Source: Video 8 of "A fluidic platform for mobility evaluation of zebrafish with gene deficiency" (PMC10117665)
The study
The authors house single live zebrafish larvae in a small droplet on a glass slide. A motor-driven spring knocks on the slide, and the vibration sets up recirculating flow in the droplet. They use the device to assess mobility and to try fluorescence imaging of fish that are confined in a droplet.

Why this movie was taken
It belongs to the imaging test. A larva described as wild-type was recorded at different magnifications on a Nikon inverted fluorescence microscope. The paper's imaged fish are 72 h post-fertilization and carry elavl3 (HuC):eGFP, so green marks neurons. Left panel: lower magnification, with a clock in seconds; right panel: higher magnification. The paper names 4× and 40× objectives, but the panels are not labelled. Whether both panels show the same fish or moment, and whether flow was on, is not stated. No scale bar is visible.

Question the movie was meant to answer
What can be seen of the larva and of any movement in it at each magnification?

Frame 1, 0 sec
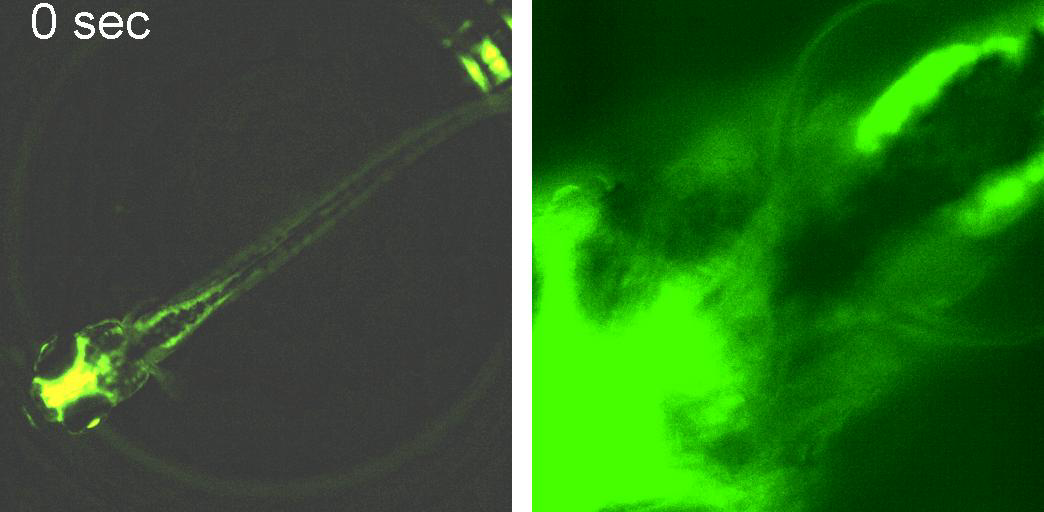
A zebrafish larva, probably about three days old like the paper's imaged fish, is held in a droplet and lies extended, with its brain as the dominant source of elavl3:eGFP signal. The elavl3 promoter is active in neurons from about the time they leave the cell cycle, so the reporter shows where neurons are, not whether they are firing. In the low-magnification view, brain tissue glows between the two dark, pigmented eyes, and the trunk tapers into a long tail with only a gentle bend.

In larvae generally, hindbrain neurons relay sensory and motor commands to spinal circuits, which contract the left and right trunk muscles alternately to swim; the heart, jaw and pectoral fins can move without a swim. The recording tests which such movements can be seen at each scale.

The closer view appears to show the back of the head and the front of the trunk. Neural signal there is saturated, so individual neurons cannot be resolved. Fine curved outlines beside the body are probably pectoral fins. The bright bands flanking the dark trunk core could include autofluorescent yolk or gut, or light reflected by pigment cells, as well as neurons. The posture suggests no strong tail bend now, but one frame cannot establish rest.

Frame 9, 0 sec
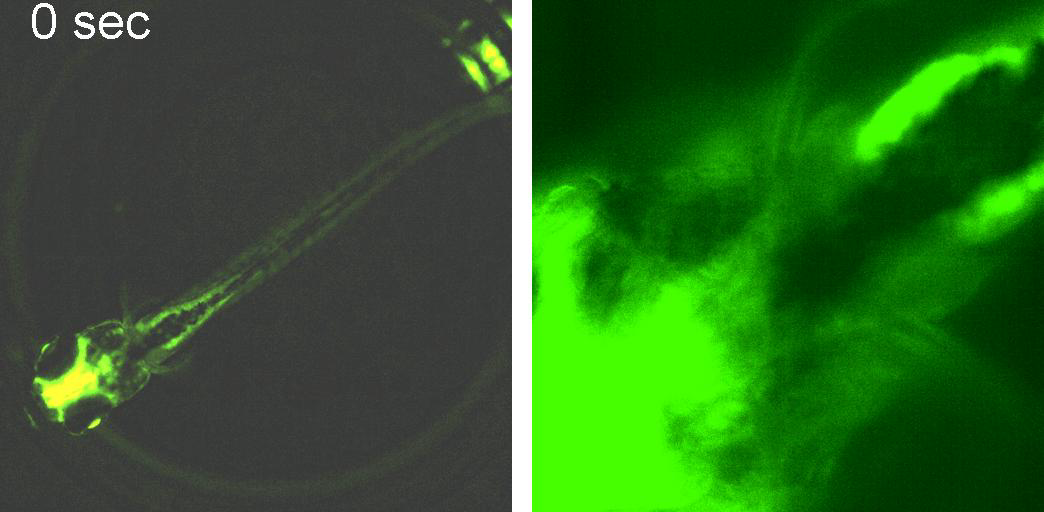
In the low-magnification view, the larva is already beating its pectoral fins when the movie opens, without a tail-beat swim. One fin is extended and blurred at changing angles, then folds along the trunk as its partner swings out. The tail also sweeps once toward the extended fin's side, by about 3% of the visible body length, and begins to return, while the head hardly moves. A weak trunk bend or the fins' push could cause this swing.

In the closer view, the larva stays still for about 0.3 s and then starts its own bout. One fin swings toward the head, the other opens, and the first turns back toward the tail. The front trunk shifts headward and then to one side. The two views therefore already differ in timing.

Antagonistic abductor and adductor muscles move these fins. Larval fins beat alternately at about 30 Hz in other work, usually with the body axis but sometimes alone, and stir water at the skin where gas is exchanged [PMC4097112]. At about 20 frames per clock second, whole strokes can be missed here; respiration is not measured.

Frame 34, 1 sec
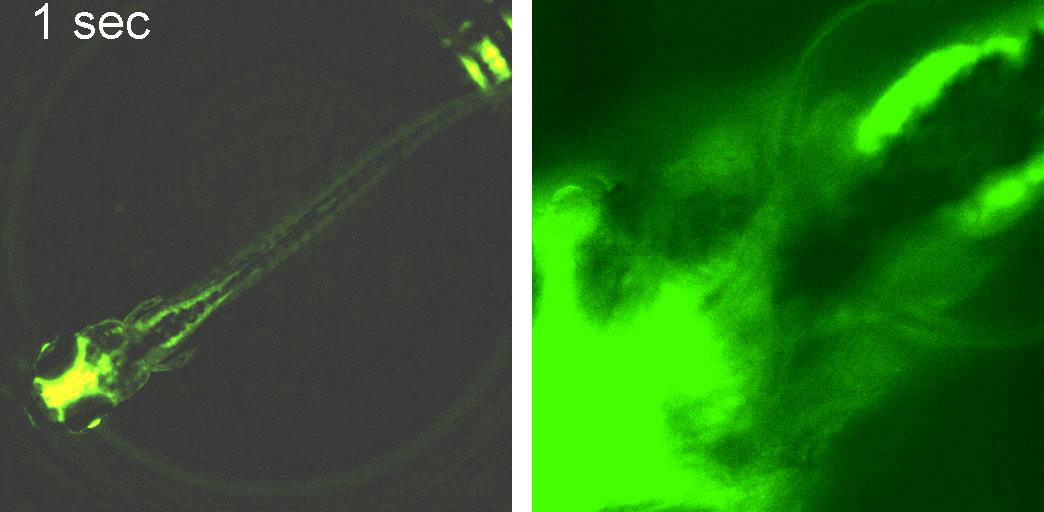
The larva continues a bout of alternating fin beats in each view and then rests. In the low-magnification view, the fins trade places several times and both lie folded by about 0.8 s. The tail, which had been pushed to one side, glides back to its resting line by about 1 s as the head stays in place. It shows no left-right beating. Repeated reversal of the fins favours active alternation over a push from flow or a single knock.

In the closer view, first one fin and then the other opens fully, twice over, with the partner folding each time. Probably abductors open one fin as adductors draw in the other. Once the fins fold, the front trunk creeps back toward its starting position over about half a second, a slow return that suggests passive recoil rather than another stroke. Near 1.3 s the body skips part of this return between neighbouring frames and the heart region starts a new beat too soon, so some time was probably cut from this view. The pause that follows has no measured start.

Steady elavl3:eGFP signal cannot show which neurons fired or stopped.

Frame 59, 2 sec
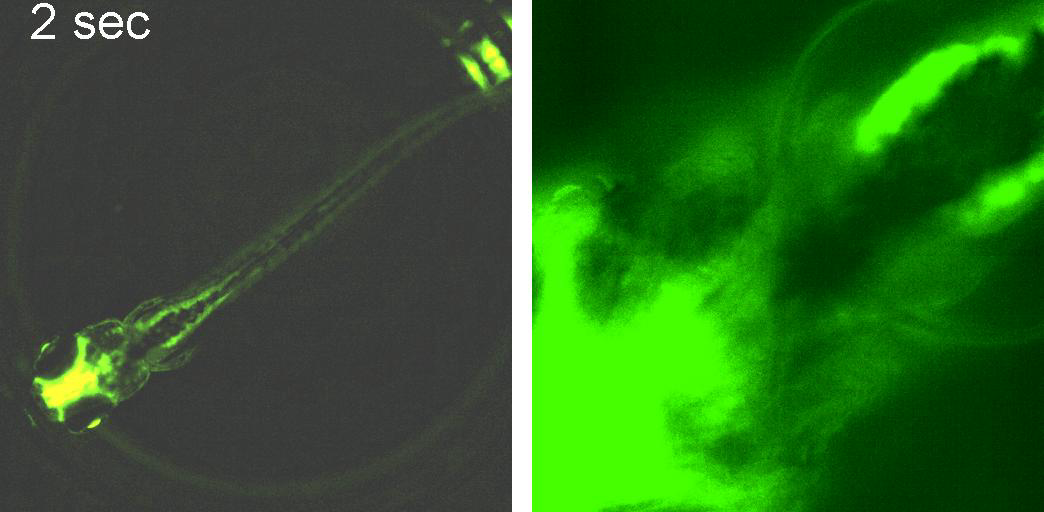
The larva stays still for about a second after its fin bout, with both pectoral fins held near the trunk and the head, trunk and tail keeping their posture in the low-magnification view. The fin outlines in the closer view also stay in place. Larvae at this age commonly move in short bouts separated by pauses, so this is probably a pause in which the fin and swimming motor circuits are driving little movement. It also fits the earlier reading of the fin beats as self-generated, since steady droplet flow would be expected to keep nudging such thin fins, although an intermittent knock is not excluded.

The heart keeps beating through this stillness. At both scales, tissue at the midline between the brain and the dark trunk core darkens and brightens about twice per clock second. In the closer view, two neighbouring parts pulse about a fifth of a cycle apart, as expected if atrium and ventricle contract in turn. Reported rates near this age are faster, about 171 beats per minute at 27 °C [PMC13262856], so cooler water, a different age or altered playback speed is possible. Steady elavl3:eGFP signal gives no measure of neural activity.

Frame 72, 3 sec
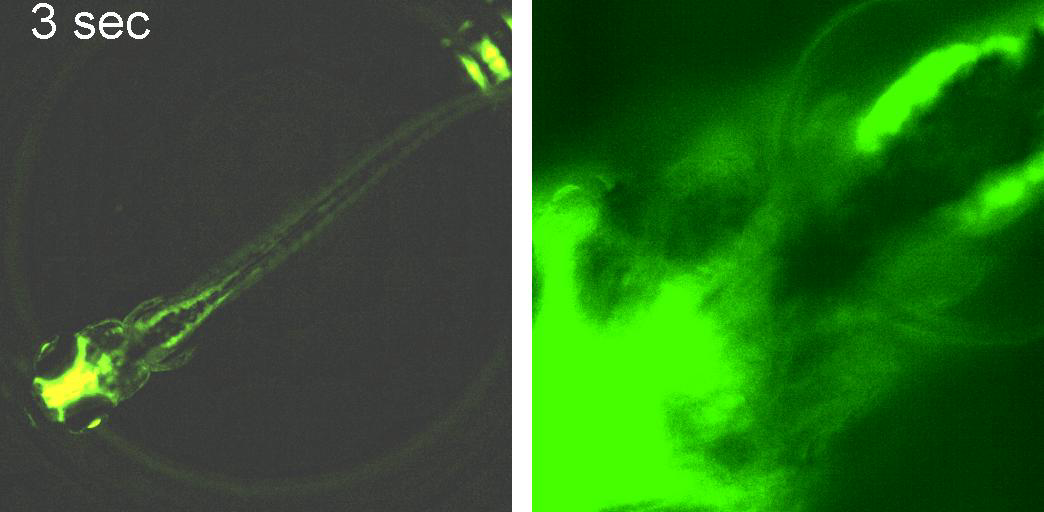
The larva prolongs its pause: the pectoral fins stay folded near the trunk in both views, and in the low-magnification view the head and tail keep their posture, with no swim or new fin beat. The fin and axial motor circuits are therefore producing no movement visible here. This fits the short bouts and longer rests common in young larvae, and continued rest of the thin fins argues further against strong, steady flow around the body.

The heart continues at the same pace. In the closer view, the midline tissue between the hindbrain signal and the dark trunk core dims twice, about half a clock second apart, with neighbouring parts taking turns as before. The low-magnification heart region also completes a beat, but not at the same moment. The rhythm is confined mainly to this region, which makes flickering illumination an unlikely cause. The brain's elavl3:eGFP signal stays saturated, so it still maps neural tissue without showing whether its neurons are quiet.

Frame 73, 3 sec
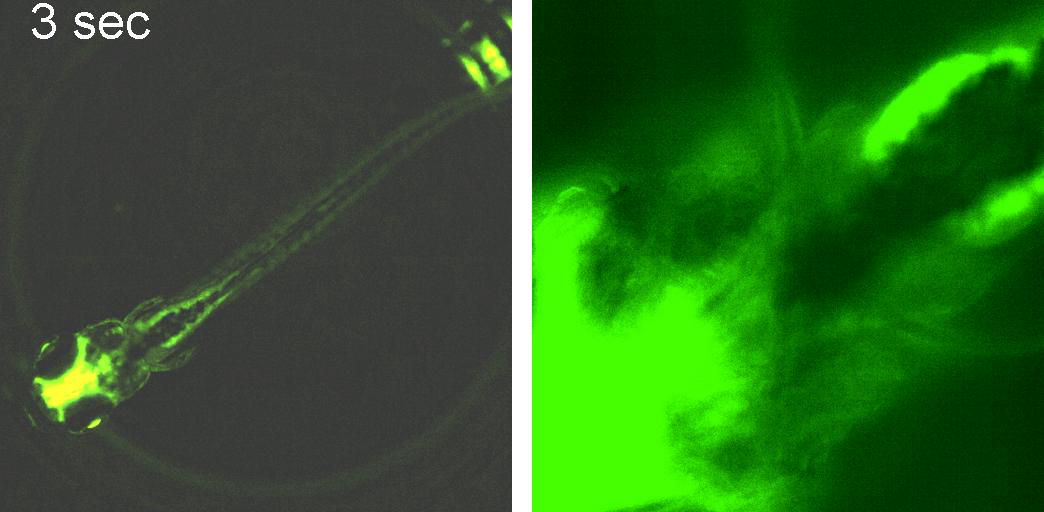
The larva in the closer view appears suddenly in the middle of another pectoral fin bout. One fin, which had pointed outward and back toward the tail, now stands away from the body and leans toward the head, while the opposite fin has opened only slightly. Such a swing probably reflects abductor contraction driven by motor neurons on that side, as in the earlier alternating beats, though a local push from the fluid is not excluded.

The front trunk lies well to the side away from the raised fin and slightly tailward; the head is displaced less. In the first bout a displacement this large took several frames to build up. Here it appears in one step, as the heart region jumps from its dimmest to nearly its brightest state and the dark edge of one eye retreats against the brain. Several unrelated movements changing together suggest that time was cut from this view, so the start of this bout was probably not shown.

In the low-magnification view, both fins remain folded and the body is still. The two views therefore probably show different moments or different animals.

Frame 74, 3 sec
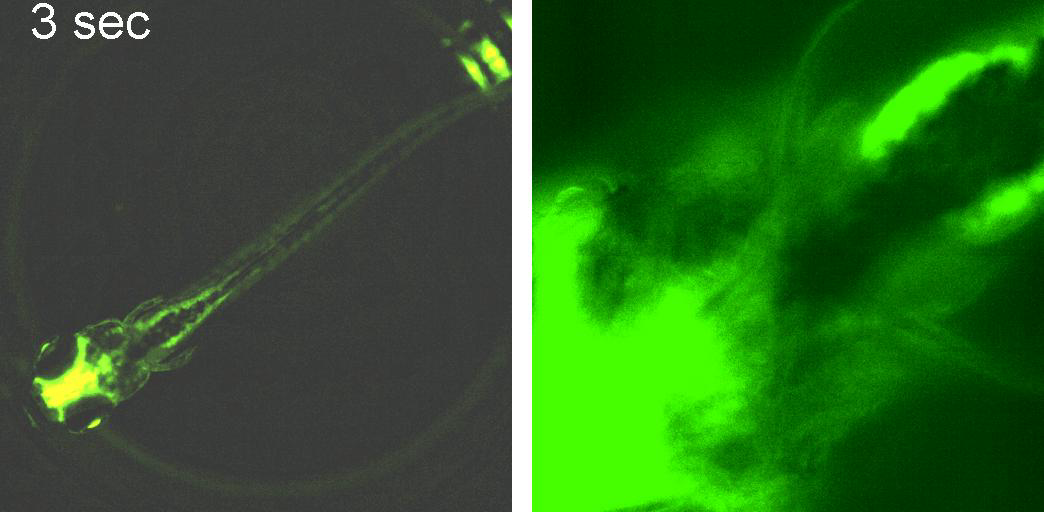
The larva in the closer view carries its fin movement into the opposite phase. The fin that had swung out and leaned toward the head now sweeps partway back, its outline curving toward the tail, while the opposite fin opens modestly away from the trunk. This exchange makes the swing look like part of an alternating beat, and makes a local push from the fluid less likely. Probably adductor muscles draw the first fin in as abductors open the other, driven by motor neurons on the two sides in antiphase; muscle activity itself is not imaged.

Both trunk bands shift slightly back toward the first fin, recovering part of their displacement. That fits a small recoil, or relaxation of a slight bend, as the fins change direction better than one-way drift. No strong trunk bend is seen.

In the low-magnification view, the larva remains still with its fins folded, again suggesting that the panels are not simultaneous views of one fish.

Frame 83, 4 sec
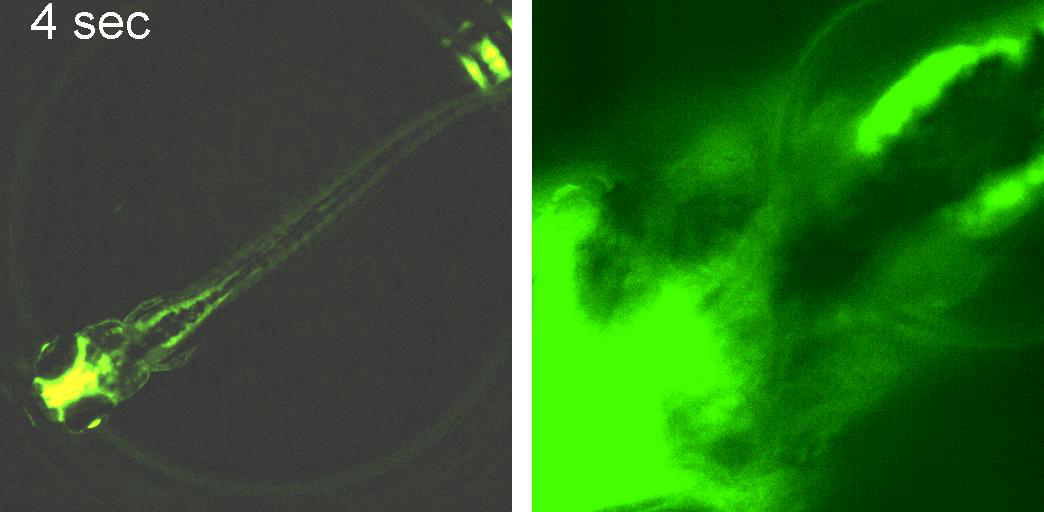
The larva in the closer view ends its short fin beat and relaxes into a pause. Both pectoral fins move back toward the trunk: the one that had leaned headward curves further toward the tail, and the opposite fin, which had opened modestly, swings in closer to the body. Both creep gradually into place after the first quick movement.

The front trunk meanwhile glides most of the way back from its displaced position, toward the side of the fin that had leaned headward. Half of this return takes about a quarter of a clock second and it slows as it nears rest. A smooth, slowing return with no further strokes suggests passive recoil of the body against the water or the droplet's confinement. Relaxing trunk muscle could contribute. The fins may also settle partly by elastic recoil after adductors draw them in; these frames cannot separate the two. The heart keeps pulsing between brain and trunk.

In the low-magnification view, the larva extends its rest with its fins folded, so the panels still disagree in timing.

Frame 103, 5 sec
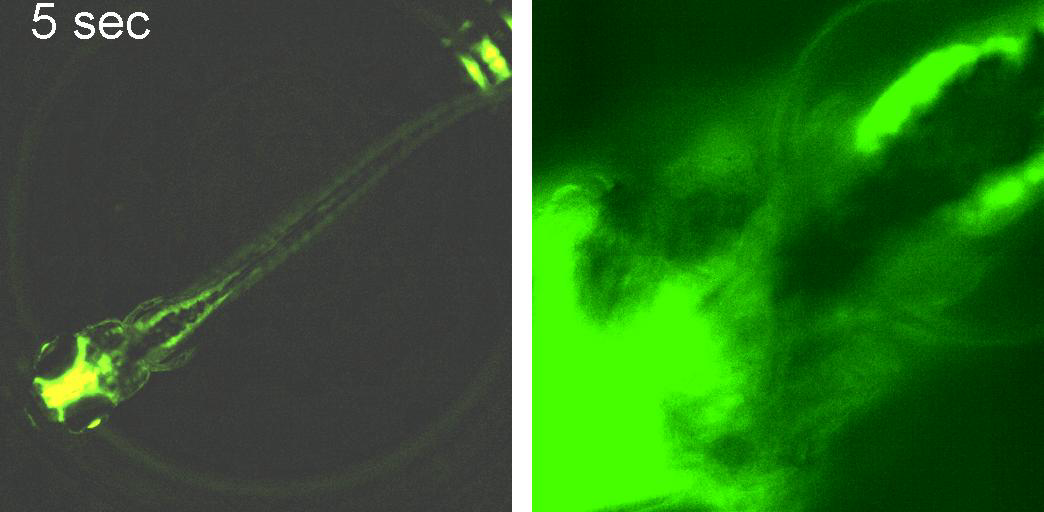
The larva in the closer view now rests after its second recorded fin bout. Both pectoral fins keep the positions they reached at the end of the last stroke, and the trunk completes the last small part of its return. The fins returned to a similar folded posture after the first bout, so this is probably their resting position, held by passive stiffness, low adductor tone or both, which these frames cannot separate.

The heart region between brain and dark trunk core dims rhythmically, with two beats visible in this one-second interval and the same offset between its neighbouring parts. Heart and fins are thus separable here: the heart maintains its pace as the fin motor system falls quiet.

In the low-magnification view, the larva prolongs its rest, with no fin beat or tail bend, and its heart also pulses about twice per clock second. Both panels therefore show stillness of the fins and body now, but a shared pause does not show that they are synchronous, given their earlier mismatch.

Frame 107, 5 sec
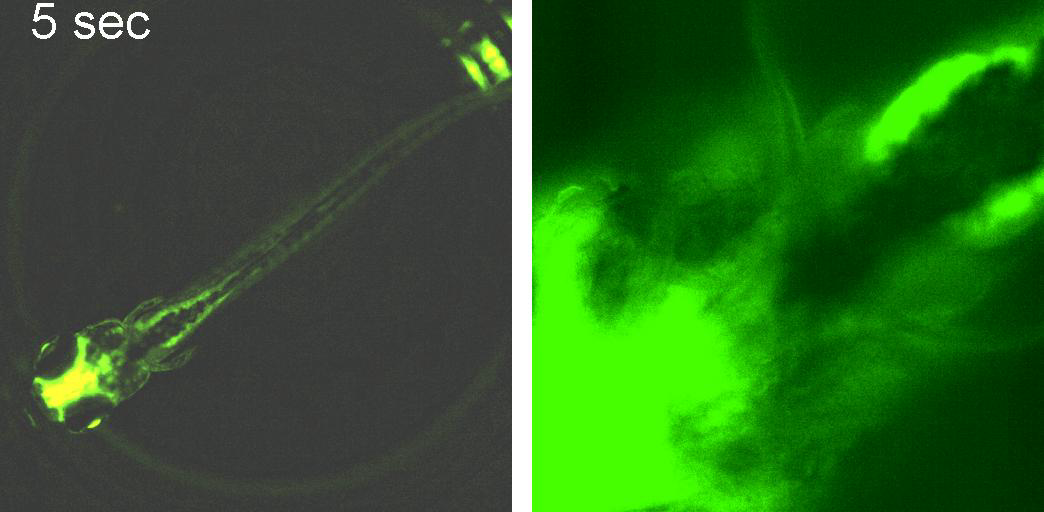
The larva in the closer view ends its rest with another bout of pectoral fin beating, whose opening is recorded. One fin swings well out from the trunk while the other, after a slight outward move, curves back toward the tail. The phases then reverse: the leading fin folds in as its partner swings out and leans toward the head. This exchange supports self-generated alternation, probably with abductor muscles opening one fin as adductors fold the other; a knock could still have triggered the bout.

The head and trunk bands move slightly headward during the first stroke. The front trunk then swings away from the second fin as it opens, with a smaller tailward shift. The trunk lay on the same side when this fin was raised in the previous bout. Recoil from the fin is possible, but in other larvae swimming slowly, each fin opens as the tail bends to the opposite side [PMC3281131], so a slight coordinated trunk bend fits too. No strong bend appears.

In the low-magnification view, the larva keeps resting with its fins folded, so the panels again differ in behaviour.

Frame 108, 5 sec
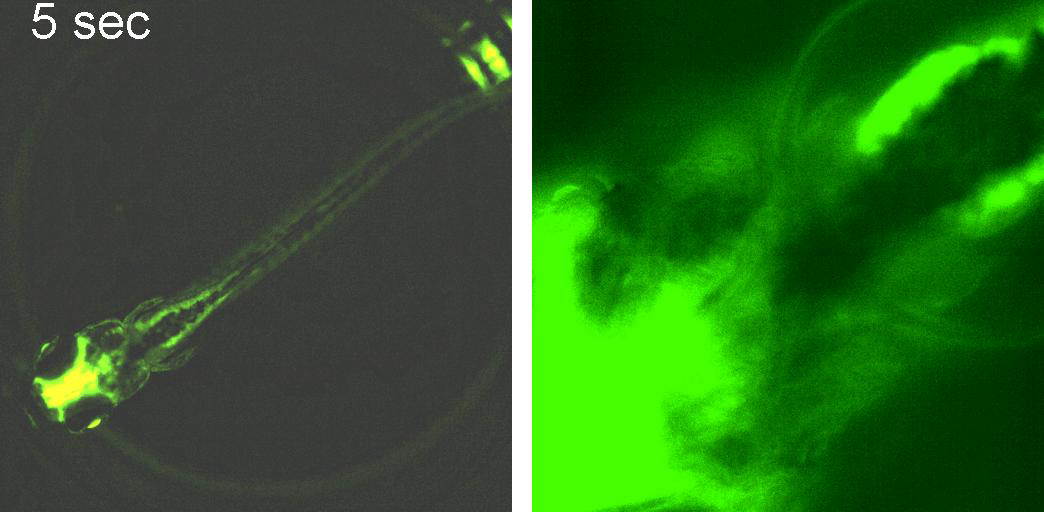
The larva in the closer view is suddenly back in its resting posture, so the end of this third recorded bout was probably not shown. The fin that had leaned toward the head now curves back toward the tail, the opposite fin lies nearly folded, and neither outline is blurred by movement. Adductor muscles and elastic recoil probably brought the fins in, but how many further strokes came first is unknown.

The front trunk also lies almost at rest, having lost nearly all of its sideways displacement between two neighbouring frames. After the second bout, the same return took about half a clock second and slowed smoothly. A passive return should not be so much faster in the same animal, so a gap in the recording explains the change better than a sharp braking stroke. It gives no evidence that the alternating drive stopped at once.

In the low-magnification view, the larva remains at rest with its fins folded.

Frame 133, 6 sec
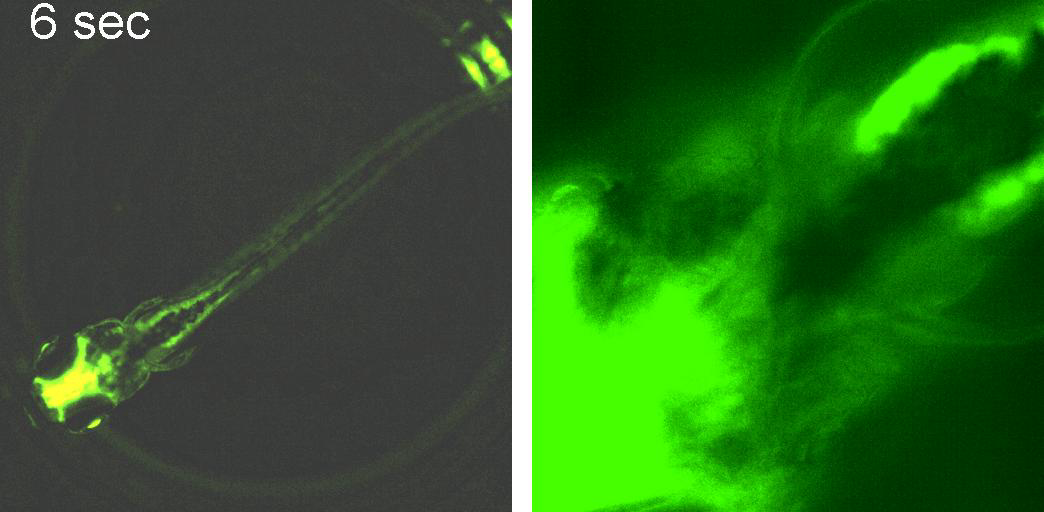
The larva in the closer view rests after its third recorded fin bout. One fin stays drawn in with its outline still curving toward the tail, and the opposite fin stays nearly folded. The trunk bands almost hold still, easing back only very slightly toward their resting line. Motor drive to the fin muscles has probably dropped to a low level, leaving passive stiffness or weak adductor tone to hold the posture. Because the end of the bout appears to be missing, the pause may have begun earlier than this view shows.

The heart beats steadily under the resting fins. The midline region between the hindbrain signal and the trunk core dims about 1.8 times per clock second, its two parts still about a fifth of a cycle apart. The edges of the trunk bands move faintly at the same rhythm, probably jostled by the heartbeat or the blood flow it drives.

In the low-magnification view, the larva remains at rest with its fins folded and tail unbent, and its heart region pulses about twice per clock second. Stillness of the fins and trunk therefore coexists with an active circulation.

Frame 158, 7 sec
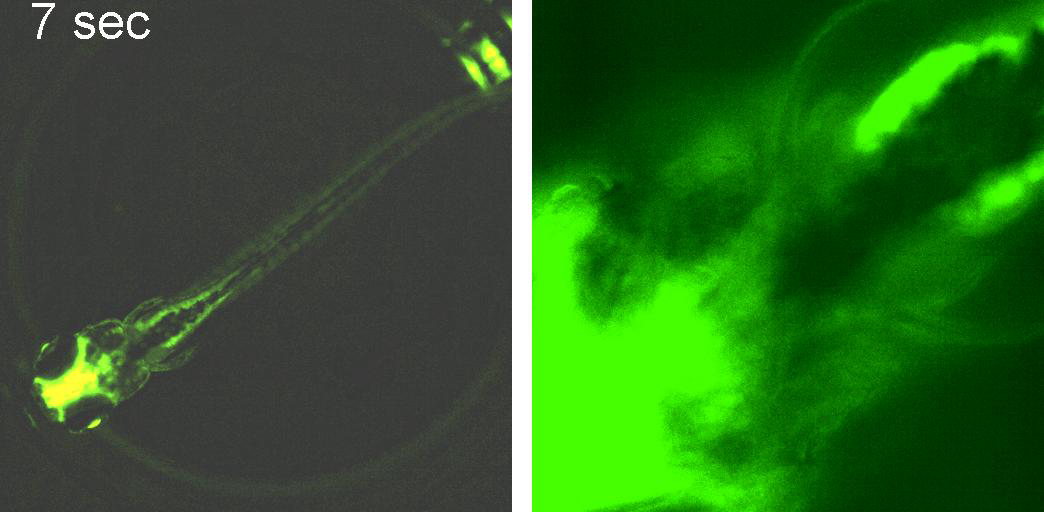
The larva in the closer view continues the pause that followed its third recorded fin bout. Both pectoral fins stay drawn in with their outlines curving toward the tail, and the trunk bands hold their place. The motor drive that opens the fins is probably still low, with passive stiffness or weak adductor tone enough to hold them. Remaining in this posture supports it as a resting position to which the fins return between bouts.

Changes at the edge of the dark trunk core follow the heart, which pulses beside it with a steady interval of just over half a clock second. No fin stroke accompanies these pulses, so they are not small fin movements.

In the low-magnification view, the larva also stays at rest, its fins folded and tail unbent, while its heart beats at a slightly faster pace. It has shown no fin beat since its early bout, whereas the closer view has shown two more, so the present shared stillness does not establish synchrony.

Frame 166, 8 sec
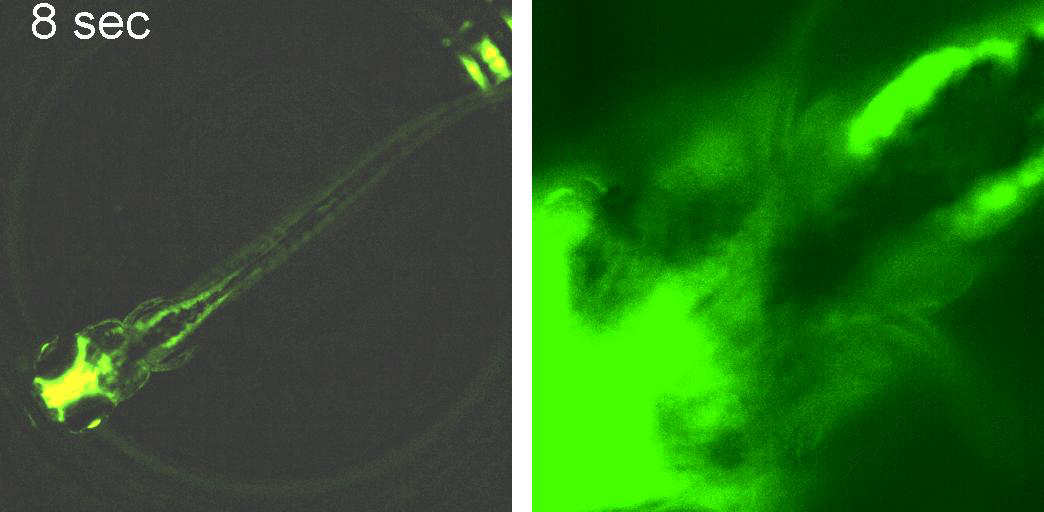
The larva in the closer view ends a recorded rest of nearly three seconds and starts a fourth bout of pectoral fin beating. It stays still for most of the interval, then both fins move outward together. The fin that led the third bout keeps opening away from the trunk, while its partner turns partway back toward the tail. The third bout opened in the same order. In other larvae, both fins commonly open together at the start of a slow swim before alternating [PMC4097112], so probably both sides receive an initial abductor drive here too, though a knock could set off both fins at once.

The trunk bands and hindbrain edge shift slightly headward as this fin opens, as in the third bout. The front of the body therefore seems to shift as a unit, more like recoil or slight thrust than local trunk flexing. No strong trunk bend appears.

In the low-magnification view, the larva remains at rest with its fins folded, so the panels again disagree.

